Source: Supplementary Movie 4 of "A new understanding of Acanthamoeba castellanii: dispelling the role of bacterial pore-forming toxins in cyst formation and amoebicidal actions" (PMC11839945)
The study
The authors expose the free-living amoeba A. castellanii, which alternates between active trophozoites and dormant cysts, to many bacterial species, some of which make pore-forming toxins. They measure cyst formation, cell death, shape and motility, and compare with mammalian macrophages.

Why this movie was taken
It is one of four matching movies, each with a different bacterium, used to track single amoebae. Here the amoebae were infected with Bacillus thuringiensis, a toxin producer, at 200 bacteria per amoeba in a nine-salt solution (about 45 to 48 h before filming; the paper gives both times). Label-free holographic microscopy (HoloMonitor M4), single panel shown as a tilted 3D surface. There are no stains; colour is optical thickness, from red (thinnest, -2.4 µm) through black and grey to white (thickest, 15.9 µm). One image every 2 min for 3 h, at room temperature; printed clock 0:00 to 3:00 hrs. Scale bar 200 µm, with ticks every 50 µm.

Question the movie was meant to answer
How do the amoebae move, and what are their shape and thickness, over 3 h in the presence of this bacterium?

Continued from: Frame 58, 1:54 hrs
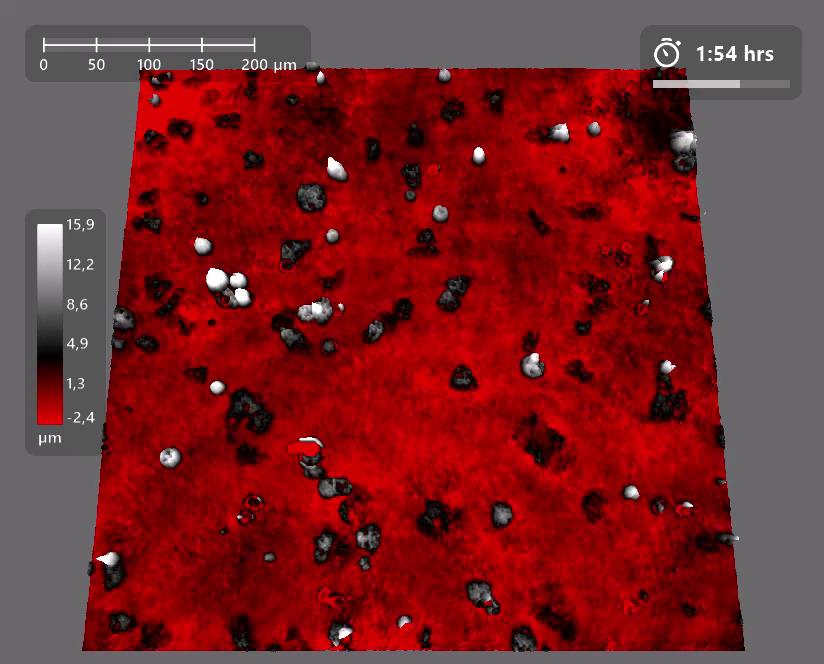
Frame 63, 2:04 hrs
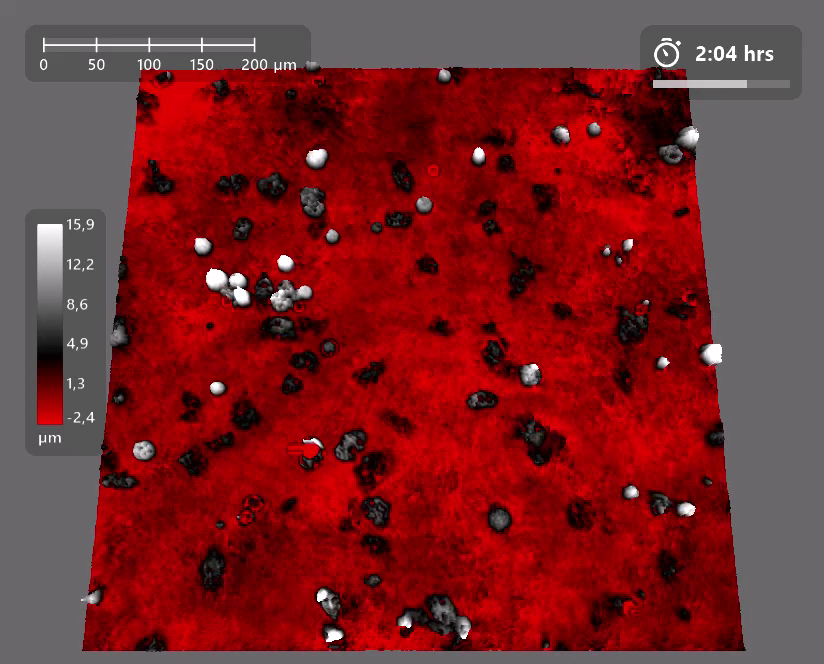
The spread trophozoites are still crawling and probing, and adhesion can apparently carry a partner along. Near the front edge, one moves about 35 µm with a compact body apparently attached, ending pressed between it and another compact cell. By contrast, a flat amoeba pauses beneath an anchored single at about 2:02 and is off it by 2:04, leaving it in place.

The rounded amoeba that closed over a small body has still not crawled or released anything. It is becoming lower and a little broader while its summed optical thickness holds, so it is probably settling and flattening without losing mass.

The rod-like body again stands up as a rounded dome while shifting about 20 µm, as it would by rolling; contraction is not required. The speckled and another domed cell glide 20–25 µm the same way in small steps, without obvious carriers and without changing outline, while anchored singles stay put. Weak drift of loosely attached cells is the simplest cause.

The very thin amoeba now has a thicker area on one side. It may be contracting or overlapped by a neighbour; contraction would further weaken leakage.

Several thin rings read as thick bodies on site again, and the foursome is complete, supporting phase error. I see no clear lysis or encystment.

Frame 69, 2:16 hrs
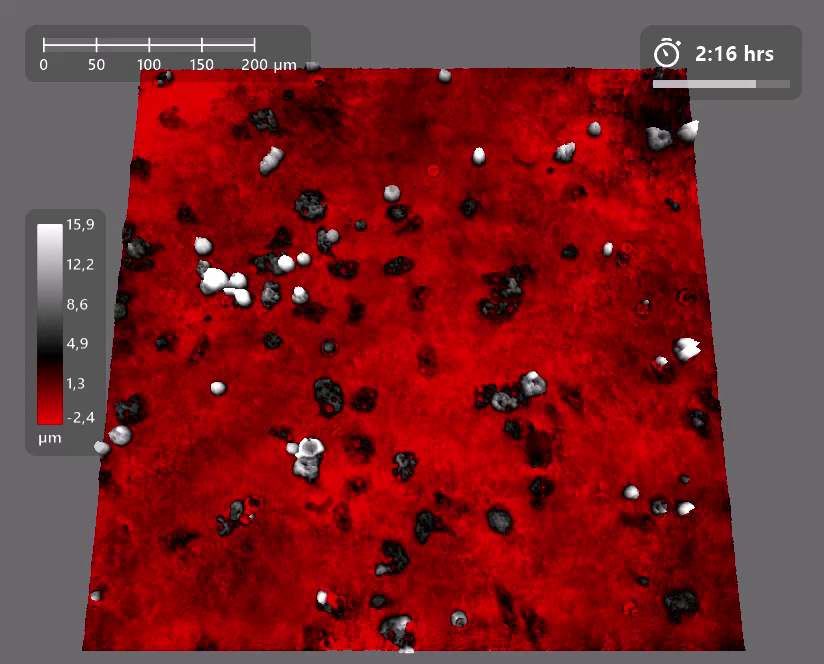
The trophozoites are still crawling, and their grip on compact bodies again proves reversible. Beside the fixed foursome, a thick, textured amoeba with attached knobs breaks apart over about ten minutes: it moves off alone, leaving three separate compact bodies, one probably carried about 30 µm to an anchored neighbour. Adhesive handling explains this better than stable engulfment or division. The rounded amoeba that took in a small body, however, still shows no release and has not moved.

The very thin amoeba's thicker side was a neighbour: a distinct amoeba peels away by about 2:06–2:08, so that thickening is no evidence of contraction. The thin cell then barely moves, leaving both extreme spreading and leakage through damaged membrane open.

The rod-like body lies down from a dome into a slanted, bent, waisted rod while gliding roughly 45 µm. It has now passed between upright and flat several times with little change in its lying length or summed optical thickness, so it is more likely a bent or two-lobed body rolling than a cell reshaping. The speckled and another domed cell travel about 25–35 µm the same way, while anchored singles stay put, as weak drift would produce. Amoebae again press against the largest thick cell. I see no clear lysis or encystment.

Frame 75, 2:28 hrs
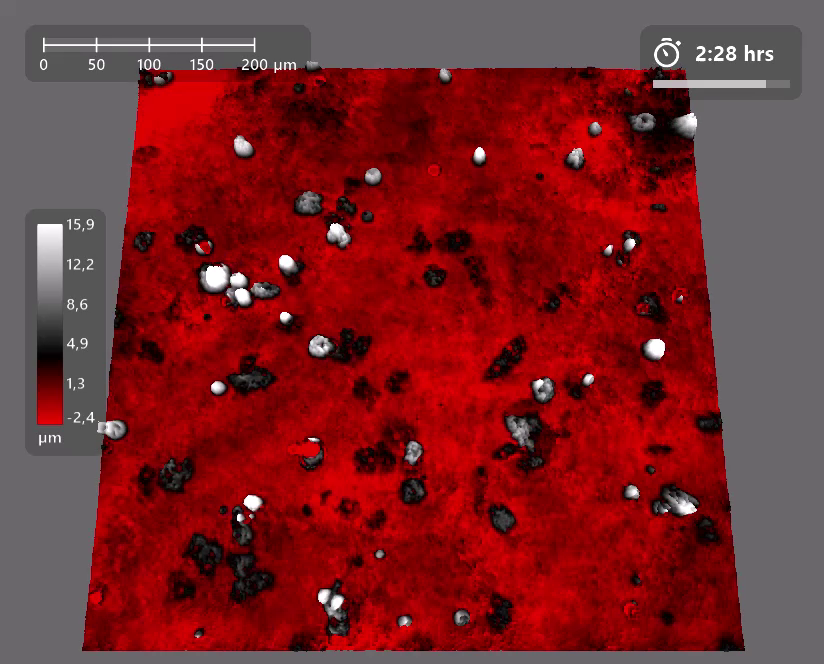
The trophozoites are still crawling and handling partners, and one gives a second hint of engulfment. Near the centre, a flat amoeba narrows toward the small, thinly haloed body at 2:18, reaches it by 2:20 and wraps it by 2:22, when the body still shows inside its rim. By 2:26 the amoeba has contracted into a compact, optically thick cell at the body's site, and at 2:28 the body cannot be distinguished. Actin-driven wrapping followed by cortical contraction could produce this, but stacking would also raise thickness, so ingestion awaits the body's fate. It is too quick to suggest cyst-wall formation. The rounded amoeba from the earlier encounter still rests in place, unchanged apart from slow flattening.

Another amoeba leaves the largest thick cell and crawls roughly 70 µm to an anchored single. A compact body shifts about 35 µm and joins an anchored rounded cell, carried by a flat amoeba that links the two at 2:20.

The rod-like body tips up into an ovoid while gliding about 30 µm, and a smooth domed cell moves about 25 µm the same way. The speckled cell, near the field's edge, is nudged back by a flat amoeba at 2:18–2:20 and nets under 10 µm. Neighbours now obscure the very thin amoeba, so leakage remains untested. I see no clear lysis or encystment.

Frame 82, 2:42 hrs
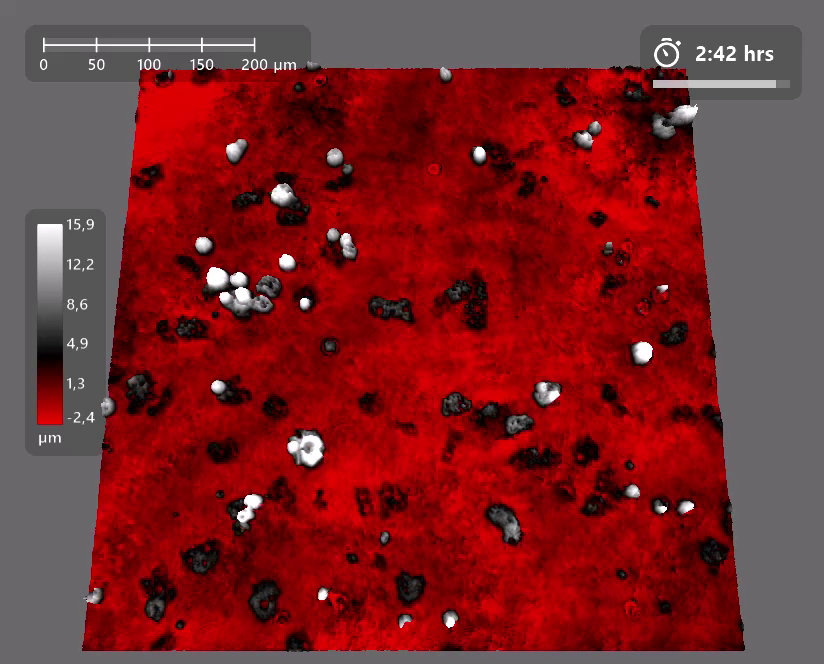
The second engulfment candidate ends in release. Near the centre, the compact, optically thick amoeba re-flattens by about 2:32, and by 2:36 it sits beside the small, thinly haloed body, which is back in view at its original site. The trophozoite then crawls off roughly 45 µm and lengthens, while the body stays put through 2:42. The earlier rise in thickness was therefore probably contraction and stacking over the body, not ingestion or the start of encystment. By contrast, the rounded amoeba that closed over a drifting body at about 1:26 has released nothing; a flat amoeba presses along its side from 2:38 and they form one elongated outline at 2:42.

Elsewhere, the thick, irregular mass resolves by about 2:30 into the anchored single and the body carried to it, with an amoeba attached to the carried body; no division is needed. Flat cells again press along the foursome.

A smooth dome shifts about 40 µm alone along the common heading. A textured, vacuolated amoeba that had hardly moved for half an hour shifts about 25 µm, mostly after 2:34, while a flat amoeba underlies it, which also makes it look thicker; it was probably carried. The very thin amoeba can no longer be found at its site by 2:42; it may have crawled off or been hidden. I see no clear lysis or encystment.

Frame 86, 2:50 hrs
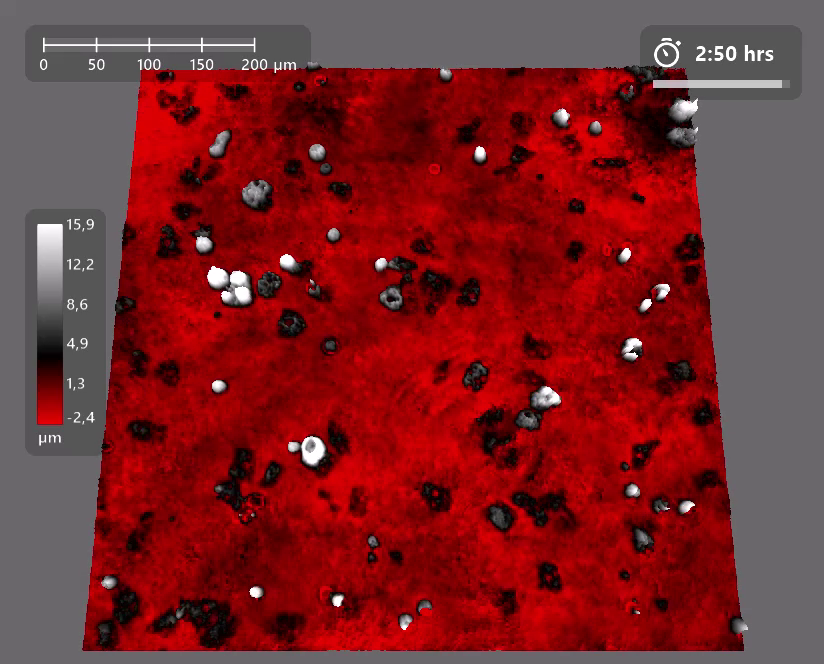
Adhesion lets a crawling trophozoite pull a compact partner along, the clearest towing yet. Near the centre, a flat amoeba that overlapped a small compact body at 2:42 slides out to one side, then leads it for about 40 µm, with the body trailing at its rear through 2:50. This is the body an amoeba had carried to the anchored single twenty minutes earlier, so it has now been hauled twice. It briefly reads as a thin ring at 2:48, a phase error rather than lysis, since it is thick again two minutes later. Other grips are released: amoebae withdraw from the foursome, an anchored single and around the largest thick cell, leaving all of these essentially in place. The flat amoeba pressed along the resting rounded cell also leaves by 2:48, and the rounded cell stands alone on its old site, with no small body let out.

A stretched trophozoite nearby contracts by 2:46 into a compact, thicker cell with a thin centre, probably a vacuole, showing ordinary reshaping.

The textured amoeba shifts about 25 µm while the flat amoeba beneath it slides off by about 2:46–2:48; it then looks broader and optically thinner because the stacking has ended, so this is no sign of spreading. The rod-like body lies down again, and several loose bodies share a heading, so drift probably contributes. I see no clear lysis or encystment.

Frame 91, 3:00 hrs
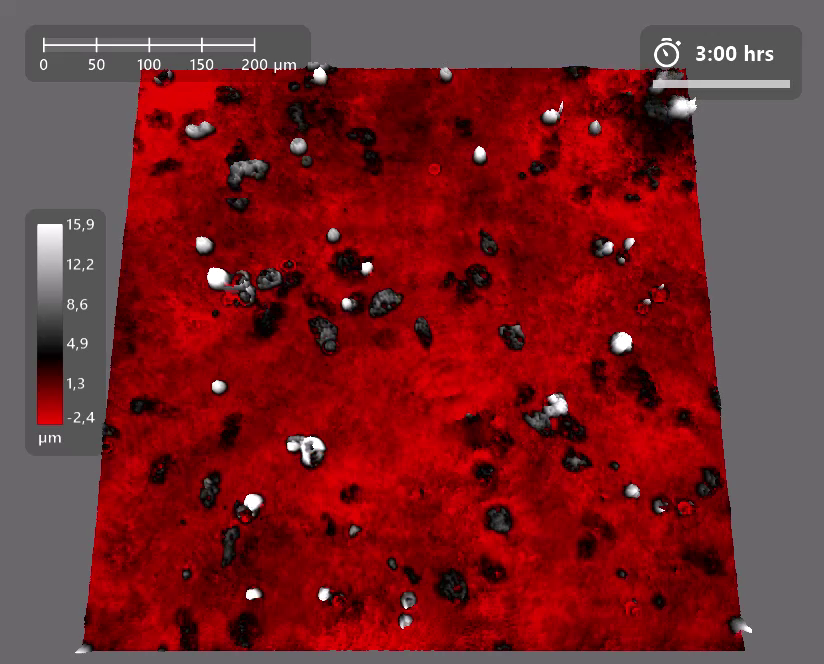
At the final frame, the spread trophozoites are still crawling and hauling partners about. The towed compact body near the centre first continues about 20 µm outward, then is drawn back roughly 35 µm by 3:00, beside a flat amoeba throughout. Its partner may have reversed polarity, or another amoeba may have taken over the adhesion. Another trophozoite crawls onto the small haloed body, which remains visible at its edge.

The textured amoeba becomes bent and elongated while shifting about 25 µm; a passing neighbour may contribute, but a flexible cortex is likelier than a finished cyst wall. The rod-like body tips and glides about 25 µm on the usual heading. A compact cell near the front edge goes a different way, but with a flat amoeba against it and then ahead of it, so it was probably towed.

The amoeba that closed over a small body at about 1:26 ends where it rounded up, lower and broader, with nothing released for over 90 minutes. Three foursome members read as rings or textured shapes within two minutes at 3:00, probably phase error plus an overlying amoeba.

Over three hours, most spread amoebae kept motile cortices despite the bacteria. I see no clear lysis or encystment, though slow encystment or earlier death among compact cells cannot be excluded.

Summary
*Acanthamoeba* trophozoites crawl by actin-driven protrusion and myosin-driven contraction; their adhesive surfaces also let them probe, push or tow neighbours. About two days after *B. thuringiensis* was added, the population is mixed at 0:00: low, irregular, vacuolated trophozoites alongside compact, optically thick cells. Most spread cells still crawl and reshape through 3:00, so their cortices probably remain functional. Many compact cells, including a tight foursome, stay anchored, as cysts or inert cells might. Others are loose and glide along one shared heading, up to about 300 µm, as weak drift would carry them; one bent, two-lobed body alternates between upright and lying, probably by rolling.

Contacts are frequent and mostly reversible. A waist-joined pair separates by 1:00, a knob-bearing amoeba sheds its compact partners by 2:16, and an amoeba that wraps a haloed body at 2:20–2:28 has released it by 2:36. One encounter is not reversed: an amoeba closes over a small drifting body at about 1:26, rounds up and stays in place to 3:00. I saw no clear lysis or encystment; ring-to-dome switches were probably phase errors.

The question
The movie answers this partly. Motility clearly persists: flat amoebae move at a median of about 5 µm/min between two-minute images, with no preferred heading and no slowing by the last hour. Sampling every two minutes misses turns, so true speed is higher; about 12 µm/min has been cited for untreated trophozoites (PMC8398851). Flat cells are irregular, about 20–35 µm across, and mostly mid-scale in thickness (roughly 4–9 µm); compact cells are mostly 10–18 µm wide and often near the top of the scale. Movement of rounded cells should not be counted as crawling: their shared heading suggests drift, and amoebae carry others. In the matching movies, the same measurement gives about 5.6 µm/min with *E. coli* 536, 3.8 with *R. eutropha* and 2.7 with *V. anguillarum*, so *B. thuringiensis* does not stand out as slowing flat cells. With one movie each and no bacterium-free control, the differences cannot be assigned to toxins.

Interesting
First, one amoeba apparently takes in a compact body about 12 µm wide and then stops crawling (1:22–3:00). Its summed optical thickness equals both partners together to within about 10% and stays constant, while it slowly flattens from about 13 to 8 µm. I am fairly confident that both remain there, less so that the body is inside. It may be digesting a dead or stressed neighbour, or be arrested itself; another haloed, firmly attached body was covered repeatedly and never kept. Membrane labelling with confocal imaging, a pH-sensitive dye on the target and a viability dye would decide.

Second, loose rounded bodies in separate parts of the field travel the same way for hours (0:12–3:00), while flat cells crawl in all directions, and a rounded cell in the *R. eutropha* movie takes nearly the same course. I am fairly confident that this is passive, perhaps convection or a tilted chamber. Tracer beads and actin inhibition would test it, and calcofluor white would show which of these cells are walled.

Third, amoebae haul compact partners. One body leaves a knob-bearing amoeba, is carried to an anchored cell (2:16–2:22), towed about 40 µm away (2:42–2:50) and brought part of the way back by 3:00. This could redistribute or cluster dormant or dying cells; the towing is clear, its function a guess. Blocking surface adhesion, for example with free mannose, and comparing displacement with and without contact would test it.

